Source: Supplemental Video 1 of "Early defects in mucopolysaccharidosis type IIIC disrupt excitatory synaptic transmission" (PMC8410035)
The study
The authors use a mouse model of MPSIIIC (Hgsnat-Geo), a lysosomal storage disease in which the enzyme HGSNAT, needed to break down heparan sulfate, is deficient. They examine synapses, synaptic proteins and transport in its neurons and compare them with wild type.

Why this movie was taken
It is part of the live imaging of axonal trafficking of synaptic vesicle precursors. Primary hippocampal neurons from mouse embryos (E16) were transduced on day 3 in culture with a lentivirus encoding synapsin 1 fused to GFP (green, marks synaptic vesicles and their precursors) and filmed on day 21 with an inverted spinning disk confocal microscope. By the text, this movie shows MPSIIIC neurons and Video 2 is the wild-type counterpart; no genotype is printed in the frames. Single panel, one channel. One frame every 2 s for 10 min (301 frames). No clock or scale bar is printed.

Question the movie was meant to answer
Do Syn1-GFP-positive vesicles move in the processes of MPSIIIC neurons, and if so how, in direction, persistence and speed?

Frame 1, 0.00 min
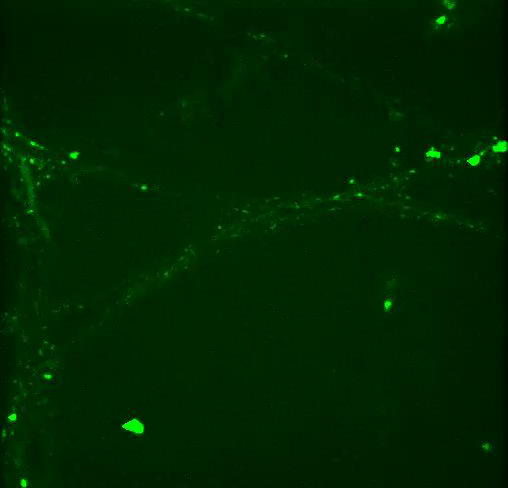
These cultured hippocampal neurons, three weeks old and by the text MPSIIIC, carry synapsin 1-GFP, a reporter that binds the outer face of synaptic vesicles and their precursors. In healthy neurons, precursors made in the soma travel along axonal microtubules, outward on kinesin-3 motors such as KIF1A and back on dynein. They pause, reverse and are shared between boutons, where synapsin helps cluster vesicles; some synapsin also moves as a soluble protein. Without HGSNAT, lysosomes cannot acetylate heparan sulfate and so store it. The experiment asks whether this disease state alters precursor supply to synapses.

Here, a bundle of processes, probably mostly axons, crosses the field and splits into two branches, studded with many small puncta over a faint continuous signal. The puncta are candidate precursors or small vesicle clusters; the faint signal fits soluble or unresolved synapsin. A few much larger, saturated bodies lie along processes or apart from them. They could be big boutons, axonal swellings packed with vesicles, or debris from dying cells, and nothing here identifies them as storage lysosomes. A single frame cannot separate moving from parked puncta, and with no identifiable soma linked to the bundle, anterograde and retrograde cannot yet be assigned.

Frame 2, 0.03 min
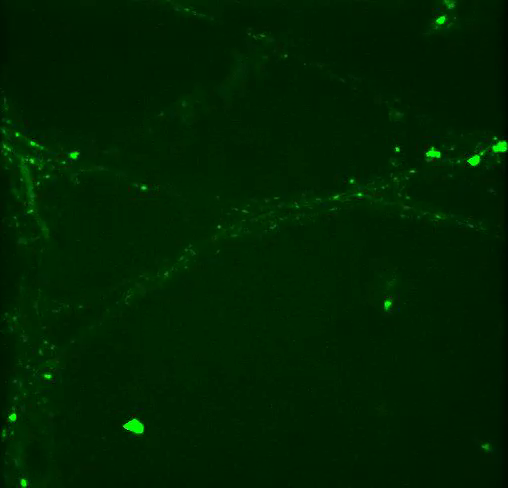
Over these 2 s the Syn1-GFP puncta that can be matched stay where they were. The brighter ones at the fork of the bundle, the dimmer ones strung along it and the large bodies all keep their positions, with no clear run in either direction. In other neurons, motor-driven precursors often travel about 1 µm/s or faster, so a vesicle in mid-run could shift by a couple of micrometres between frames, though with no scale bar I cannot convert that to this field.

The matched puncta are therefore probably vesicle clusters held at boutons, or precursors pausing between runs. One interval cannot tell these apart, nor does stillness this brief point to a transport defect, since many synapsin puncta in healthy axons are also stationary at any moment. The faintest puncta are too close to the background to follow, so some movement could be missed.

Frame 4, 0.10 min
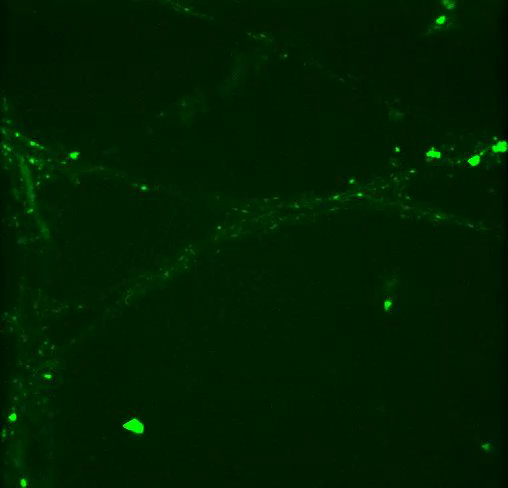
Most of the Syn1-GFP puncta in this bundle are still held in place, now about 6 s into the recording. Both the brighter ones near the fork and the small clusters further back along the bundle keep their spacing across each 2 s step. A few faint puncta along the bundle's edges strengthen or fade slightly, but none makes successive steps along a process, so I do not count them as transport.

The longer hold makes continuous motor-driven runs unlikely for these matched puncta, though pauses of several seconds remain possible. Some are probably bouton vesicle clusters. In other synapses, synapsin helps hold vesicles together in condensed, liquid-like clusters, which can stay put as a whole while individual vesicles and synapsin molecules exchange. This reporter would not show that exchange, because the total signal hardly changes. The hold is still too short to suggest an MPSIIIC defect.

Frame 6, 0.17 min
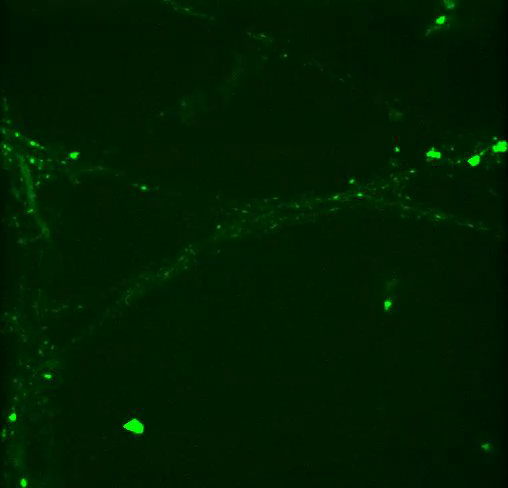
Most Syn1-GFP clusters remain anchored 10 s into the recording, but one dim vesicle packet has probably begun to move. In the crowded group where processes meet at the edge of the field, a small punctum beside a bright cluster shifts a short way outward over the last two to four seconds, as a precursor setting off on its motors would. Two or three short steps are too few to call it a run.

Beyond that group, a lone bright punctum on a thin process running toward the main bundle stays put. It is probably an en passant bouton, where synapsin holds a vesicle pool in place, though a stalled packet would look the same. Next to the group, one thicker process carries a smooth, continuous signal with puncta on and around it. It may be a dendrite or a proximal neurite filled with soluble, overexpressed synapsin, with boutons from other axons resting against it; without a dendritic marker this is a guess.

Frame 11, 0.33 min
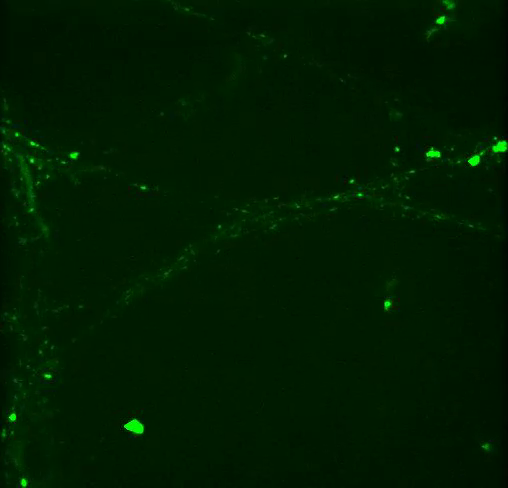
A Syn1-GFP packet makes the first followable run. The dim punctum that set off from beside a bright cluster in the crowded group moves in successive 2 s steps along a thin neurite, away from that group and toward the large bright cluster where the side process begins. By 20 s it has covered most of that gap. Steps that keep one direction along one neurite fit a vesicle precursor carried by a microtubule motor. Without a soma linked to this neurite I cannot say whether kinesin or dynein drives it.

The other clusters stay anchored: the fork, the two branches, the lone side-process punctum and the punctum on the thick, smooth process all hold their places, as tethered vesicle pools would. So the same neurons carry a mostly parked pool and at least one small, dim, mobile packet. Stable clusters are also normal in mature wild-type axons, so their stillness alone does not indicate an MPSIIIC defect.

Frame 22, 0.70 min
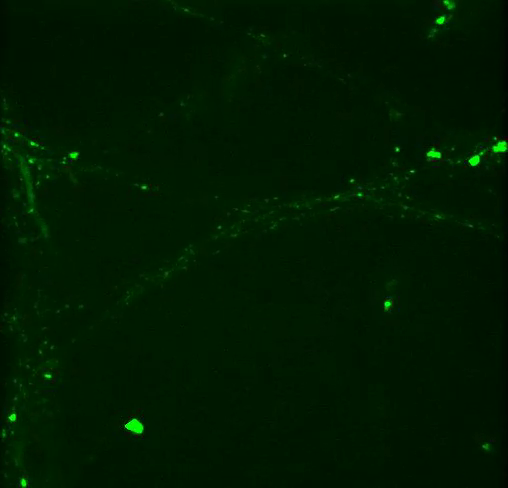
The moving Syn1-GFP packet has stopped. It finished its outward run at about 0.4 min and now sits just short of the large bright cluster where the side process begins, next to a small resident punctum. A run of some 20 s that ends beside a bouton-like cluster fits a precursor detaching from its track or being caught near a presynaptic vesicle pool; a pause before another run would look the same.

The puncta at the fork and along both branches keep their order and spacing. The faint punctum between the lone side-process punctum and the main bundle is a little clearer, but it has been at that site since the recording began, so it is probably a dim resident cluster.

The bright clusters largely keep their synapsin, dimming only modestly and without spreading into the axon. In other neurons, strong firing leads to phosphorylation of synapsin, which then disperses from boutons and re-clusters at rest. Nothing on that scale is seen here, though activity was not measured.

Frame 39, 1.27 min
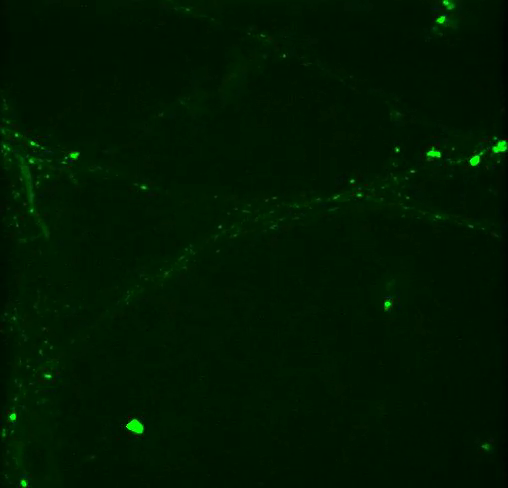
The Syn1-GFP clusters stay tethered through 76 s. In the bundle, at its fork and along both branches, the puncta keep the same order and spacing, and none makes a run I can follow. The faint punctum between the lone side-process punctum and the bundle is still in place, though dimmer, after more than 30 s. It is therefore probably a small resident cluster or a long-paused precursor rather than a vesicle in transit.

A hold this long makes ordinary brief pauses an unlikely explanation for the whole set. Vesicle pools held by synapsin and the presynaptic scaffold fit better, but precursors stalled off their motors would look the same. A few of the faintest puncta, including some beside the crowded processes, have dimmed in place, with no matching signal advancing nearby; bleaching or slight defocus could explain this, so I do not count it as departure. Whether this low mobility is specific to MPSIIIC needs the wild-type comparison.

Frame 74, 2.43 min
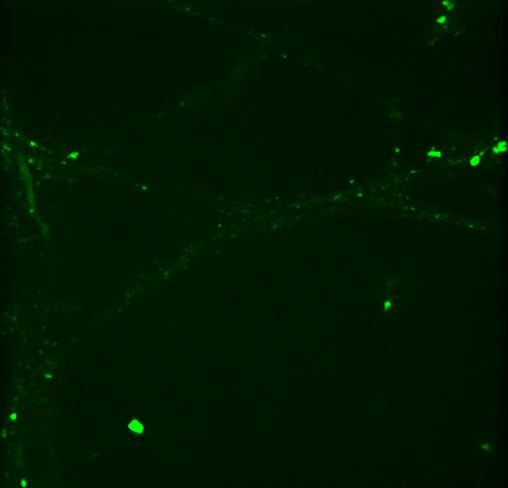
Syn1-GFP packets are now clearly being transported. On the lower branch, a packet travels inward toward the fork from about 1.4 min. It threads past resident puncta, halts for several seconds beside a bright cluster at about 1.75 min, then runs on and parks at about 1.9 min, nearer the fork, where it still sits. It covers roughly a sixth of the field's width in half a minute, with quick steps broken by stops, as motor-driven precursors do. On the far stretch of the bundle, a dimmer packet moves away from the fork between about 2.1 and 2.4 min, so the bundle carries traffic that does not all share one direction.

The packet beside the large cluster at the start of the side process has crept up to it and can no longer be told apart from it, so it may have been captured.

The bright resident clusters hold their sites, and many faint ones dim where they sit, most likely from bleaching. Beside the large bodies away from the bundle, streaks and spots shift and separate; loose debris or small motile extensions could do this, and no path along a neurite can be traced.

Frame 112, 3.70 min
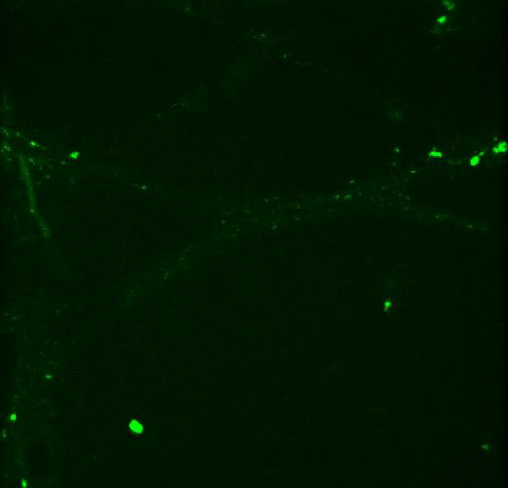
The packet parked on the lower branch resumes its run toward the fork, reaches a bright resident cluster there, and that cluster then moves. The packet sets off at about 2.8 min, pauses briefly at about 2.9 min and touches the fork cluster at about 3.13 min. Within the next 6 s most of the cluster's Syn1-GFP slides about half the gap to its neighbour, in visible steps, leaving a dim remnant behind. The signal gained at the new site roughly matches that lost from the old one, while the neighbour stays steady, so this is a vesicle cluster relocating. The newcomer may have joined and left with it, or its arrival may be a coincidence on an overlapping axon.

Other traffic appears. From the cluster at the start of the side process, a dim packet emerges on the far side at about 2.8 min and moves out along the faint process away from the bundle. It may be the packet that docked there earlier, released again. On a second faint process, another dim packet runs for several seconds away from the large bodies of the upper branch. Most bright clusters stay anchored.

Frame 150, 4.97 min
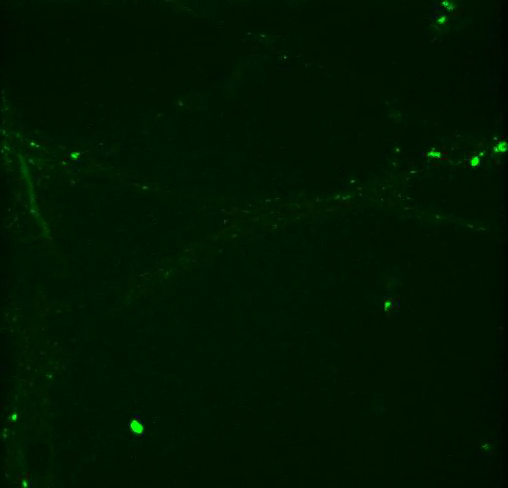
A Syn1-GFP packet completes a long run, the clearest directed transport so far. The dim packet that left the cluster at the start of the side process continues along the faint process away from the bundle, passes a resident punctum there at about 3.75 min, and leaves the field at about 4.5 min. It has covered about half the field's width in 1.6 min, always away from the crowded group, with changes of pace but no reversal. That is how a precursor on a motor behaves; without an identified soma it could be going out or returning.

The resident punctum brightens from about 4.3 min and stays put, after the packet has passed; some vesicles could have been left behind, or focus may have sharpened it. A second packet becomes distinct on the far side of the same bright cluster, creeps outward and sets off along the same process at about 4.85 min.

At the fork, the relocated cluster holds for over a minute and then draws out toward its neighbour, so the two now nearly touch. The other bright clusters keep their order and spacing.

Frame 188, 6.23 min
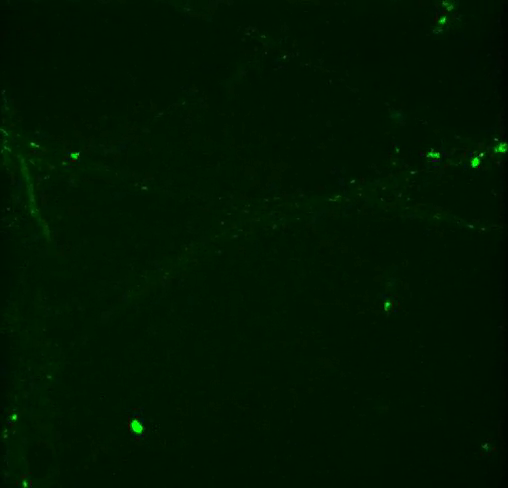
The relocated vesicle cluster at the fork now joins its neighbour. Starting at about 4.97 min, its Syn1-GFP flows across the remaining gap within about 10 s, and by 5.2 min the two make one compact spot at the neighbour's site, which brightens as the other site empties. It holds for over half a minute, then draws out into a short, dim streak along the bundle by about 6.0 min. This fits a packet joining a resident pool that then loosens, as in the vesicle sharing between boutons described in other hippocampal neurons [PMC3362565]. Merged signal does not show that vesicles mixed, and axons overlapping in the bundle could look similar.

On the faint process away from the bundle, the second packet follows the route of the first. It runs to the resident punctum there by about 5.4 min. A similar dim packet is next seen resting further along from about 5.8 to 6.1 min, then moving on in the same direction; it is probably the same one, though the stretch between was not traced. The other bright clusters stay anchored, and a mid-branch punctum on the lower branch dims in place.

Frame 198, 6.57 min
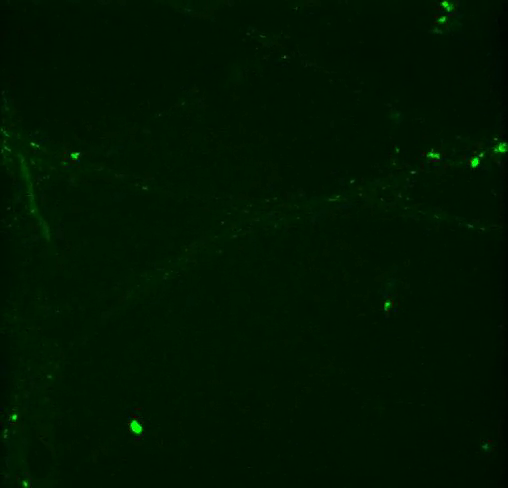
The second Syn1-GFP packet finishes its run on the faint process away from the bundle. Over these 20 s it advances step by step along the last visible stretch, in the same direction as the first, and reaches the edge of the field by the end. Two packets following one route away from the crowded group suggest that this neurite has a preferred direction of traffic, at least here, though two runs are few.

At the fork, the loosened cluster has not gone on to split. It is still a short streak along the bundle, with no separate packet leaving either end. Because it has lasted about half a minute, it is more likely a vesicle pool spread a short way along the axon, or two packets parked end to end, than a vesicle in mid-run.

The neighbouring fork punctum, the side-process cluster and those on both branches keep their spacing, as captured pools would. One faint punctum within the bundle dims in place with no signal advancing from it, so focus or bleaching explains it as well as departure does.

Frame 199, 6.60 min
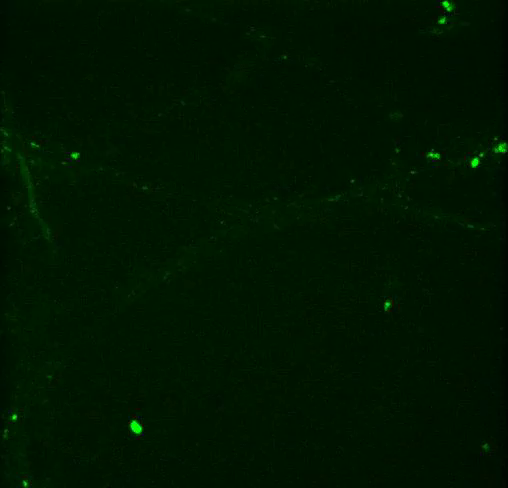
The Syn1-GFP clusters show no relocation over these 2 s. The side-process cluster, its fainter companion toward the bundle, the short streak at the fork and the puncta on the lower branch all stay at their sites, as vesicle pools held at boutons would, though stalled precursors would look the same.

Many of the faintest puncta blur or drop out together, along the far stretch of the bundle, at the fork and beside the thick, smooth process. Vesicles on separate axons are unlikely to leave in the same 2 s step, and no displaced packets appear nearby, so this is more likely a focus or video-encoding change than departure or synapsin dispersal. Bleaching alone would not act so abruptly, so some of the in-place dimming I put down to bleaching earlier may share this cause. With the dim puncta less resolved, this interval says nothing about whether small precursors are moving.

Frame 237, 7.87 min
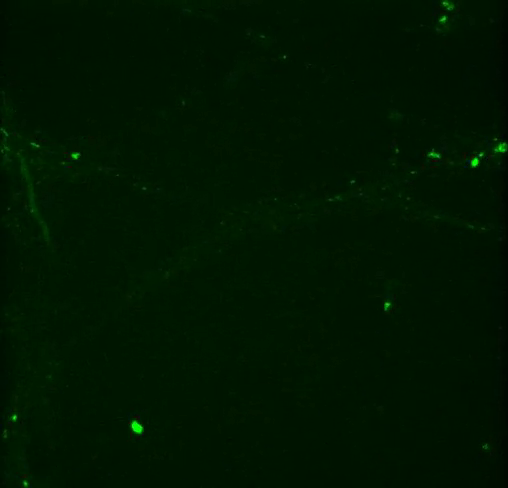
The bright Syn1-GFP clusters keep their sites for another 76 s. The lone side-process cluster, the punctum beside the fork and the pair on the lower branch show no net displacement, as expected of vesicle pools held at boutons, or of precursors that have lost their motors.

Traffic on the faint process away from the bundle has slowed. Between about 7.0 and 7.3 min a dim spot probably makes a short advance there, away from the crowded group, to the resident punctum, and is not seen beyond it. It is close to the background, so I hold this loosely; if real, it is a packet stopping at a bouton that two earlier ones had passed.

The short streak at the fork stays in place and now looks more like two small puncta side by side, which favours two packets parked end to end. Neither has moved away. Many faint puncta along the bundle and around the fork are visible again at or near their former sites, so their abrupt loss at 6.60 min was an imaging change, not vesicle departure or synapsin dispersal.

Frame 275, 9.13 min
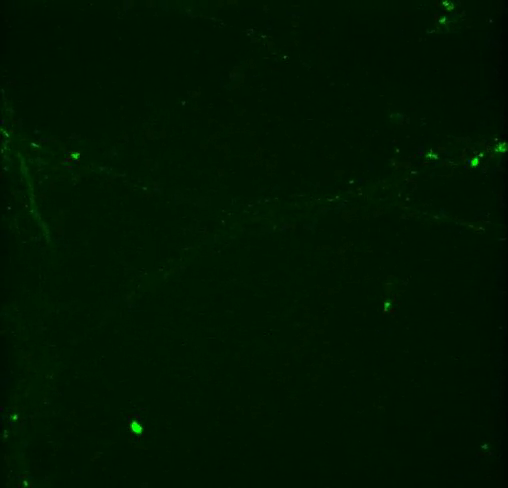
The synaptic vesicle clusters remain anchored for another 76 s, and no Syn1-GFP punctum makes a followable run. The pair at the fork keeps its position and spacing, so these packets, if there are two, have now been parked for about three minutes since the streak appeared. This fits capture at a bouton better than a brief pause, though precursors detached from their motors would look the same. The punctum beside the fork, the pair far along the lower branch and the side-process cluster with its dimmer companion also hold.

One large body on the upper branch changes outline slightly without moving or releasing a packet I can trace. Vesicle clusters could be rearranging inside it, but a small focus change would explain this equally well. Some faint puncta within the fork and along the far bundle dim in place, with nothing advancing from them, so they are not evidence of departure. Near the end of the recording, the visible pool is mostly stationary, while small, dim precursors remain poorly sampled.

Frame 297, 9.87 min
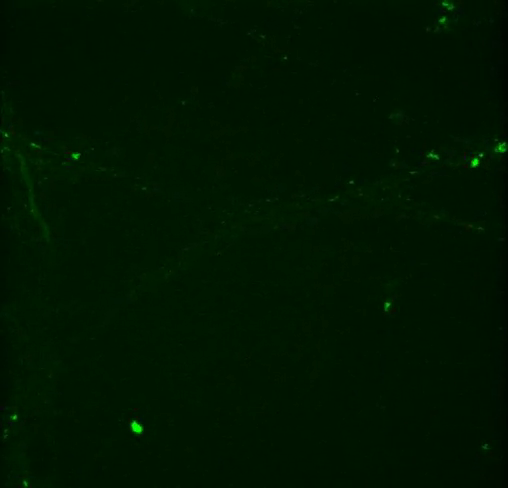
Most synaptic vesicle clusters stay anchored, but a dim Syn1-GFP packet is probably moving again near the end. On the second faint process, from about 9.75 min, a small spot advances in successive steps away from the large bodies of the upper branch, the direction taken there by the packet seen at about 3.1 min. It is barely above background, so I call it probable; its steady steps along a neurite already used by a packet favour transport over noise.

The side-process cluster, the punctum beside the fork and the pair on the lower branch all hold their sites. The two spots at the fork look like one short, tilted streak in the same place, so two parked packets or one elongated pool remain possible.

Over nearly 10 min, then, these neurons show two populations: bright clusters that mostly stay, as captured pools would, and a few dim packets that run, pause and run again. Bleaching has made such small packets harder to see by now, so fewer late runs need not mean that transport has slowed.

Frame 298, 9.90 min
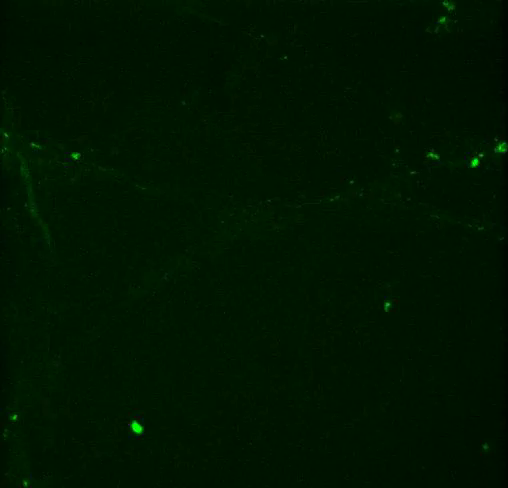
The bright synaptic vesicle clusters do not relocate over these 2 s. The punctum beside the fork, the side-process cluster and those on the lower branch keep their sites, as resident or stalled pools would.

Faint puncta drop out or sharpen together across separate neurites, as at 6.60 min, which points to a video-encoding refresh rather than vesicle departure. The side-process cluster becoming a short streak, the fork streak resolving into two spots and the straight faint thread behind them all appear with this refresh, so none is good evidence of vesicles rearranging or of both spots lying on one axon.

A similar refresh fell at 3.30 min, but the cluster at the fork had already finished its move by then, so that relocation does not depend on it. The dim packet on the second faint process is lost in the refresh and cannot be followed across this step.

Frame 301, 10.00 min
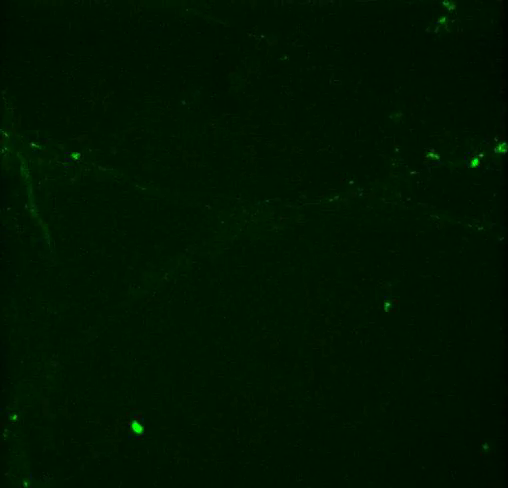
The bright synaptic vesicle clusters end the recording where they were 6 s ago. The side-process cluster, the fork pair and the lower-branch puncta keep their sites, as pools captured at boutons or precursors stalled off their motors would.

A faint Syn1-GFP spot is seen near where the side process meets the bundle at 9.97 and 10.00 min. A dim spot was already at that site before the video refresh at 9.90 min, so it is probably a resident cluster resolved again rather than a new arrival. On the second faint process, a speck at 9.97 min lies further along the path of the packet followed just before; it is probably that packet still travelling, too faint to be sure.

Over 10 min, then, most of the visible vesicle pool stays in place, while a few dim packets make directed runs broken by pauses. Precursor transport is therefore not abolished in these neurons. Whether runs are rarer or slower than in wild type cannot be told from this field.

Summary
Synapsin 1-GFP binds synaptic vesicles and their precursors. In other neurons, motors carry precursors along axonal microtubules, and synapsin helps hold vesicles in boutons. In these day-21 hippocampal neurons, MPSIIIC by the text, most bright clusters stayed in place for 10 min, as captured vesicle pools or stalled precursors would, while a few dim packets travelled. One left the crowded group at 0.1 to 0.4 min and parked beside the bright cluster at the start of the side process. Another ran inward along the lower branch (1.4 to 1.9 min), rested almost 50 s, and reached the fork at 3.13 min. Most of the fork cluster it met then moved about half the gap to its neighbour (3.13 to 3.27 min), merged with it by 5.2 min and later drew out into a streak or pair. Two packets left the cluster at the start of the side process along one faint process, the first crossing about half the field (2.8 to 4.5 min), the second following from about 4.85 min and probably leaving at 6.6 min. Shorter runs occurred in the far bundle (2.1 to 2.4 min) and on a second faint process (about 3.1 min, probably again from 9.75 min). Most puncta lost over three quarters of their signal where they sat, mostly probably by bleaching; shared dropouts at 3.30, 6.60 and 9.90 min are video encoding.

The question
Yes, some move. Most bright Syn1-GFP clusters are stationary, but small, dim packets make directed runs of seconds to over a minute, with changes of pace, pauses from seconds to almost a minute, and no clear reversal. Different neurites carry traffic different ways: inward to the fork on the lower branch, away from the fork in the far bundle, away from the crowded group on the faint process. No soma is linked to these paths, so none can be named anterograde or retrograde. The long run averaged about 0.5% of the field's width per second, and the fastest steps were over twice that; without a scale bar this is not a speed in µm/s. If the field were about 100 µm wide, a guess, it would be about 0.5 µm/s. Fainter or faster carriers could be missed. In the wild-type video packets also run and pause among mostly stationary boutons. One field of each, differing in density and brightness, cannot show whether MPSIIIC transport is rarer or slower; that needs counts over many axons.

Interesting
1. Packets may be exchanged at resident clusters. One reached the fork cluster just before that cluster moved (3.13 to 3.27 min); another docked at the cluster at the start of the side process by about 2.5 min, and a packet left its far side at about 2.8 min. The movements are clear; whether vesicles were exchanged, or packets simply passed on overlapping axons, is not. Photoactivatable synapsin in sparsely labelled axons, with a second vesicle marker, would test it.

2. The thick, smooth process keeps about half its continuous signal to the end, while most puncta measured keep less than a quarter (0.17 to 10.00 min). A large soluble synapsin pool refilling bleached molecules, or synapsin leaving clusters, could explain this. I am fairly sure of the contrast, unsure of the cause; focus may contribute. FRAP, z-stacks and a dendritic marker such as MAP2 would help.

3. Large, bright bodies along the upper branch persist throughout. They could be axonal swellings where vesicles accumulate, big boutons or debris. Their persistence is clear, their identity is not. Staining for LAMP1, heparan sulfate, bassoon and tubulin, with electron microscopy and wild-type counts, would distinguish these.

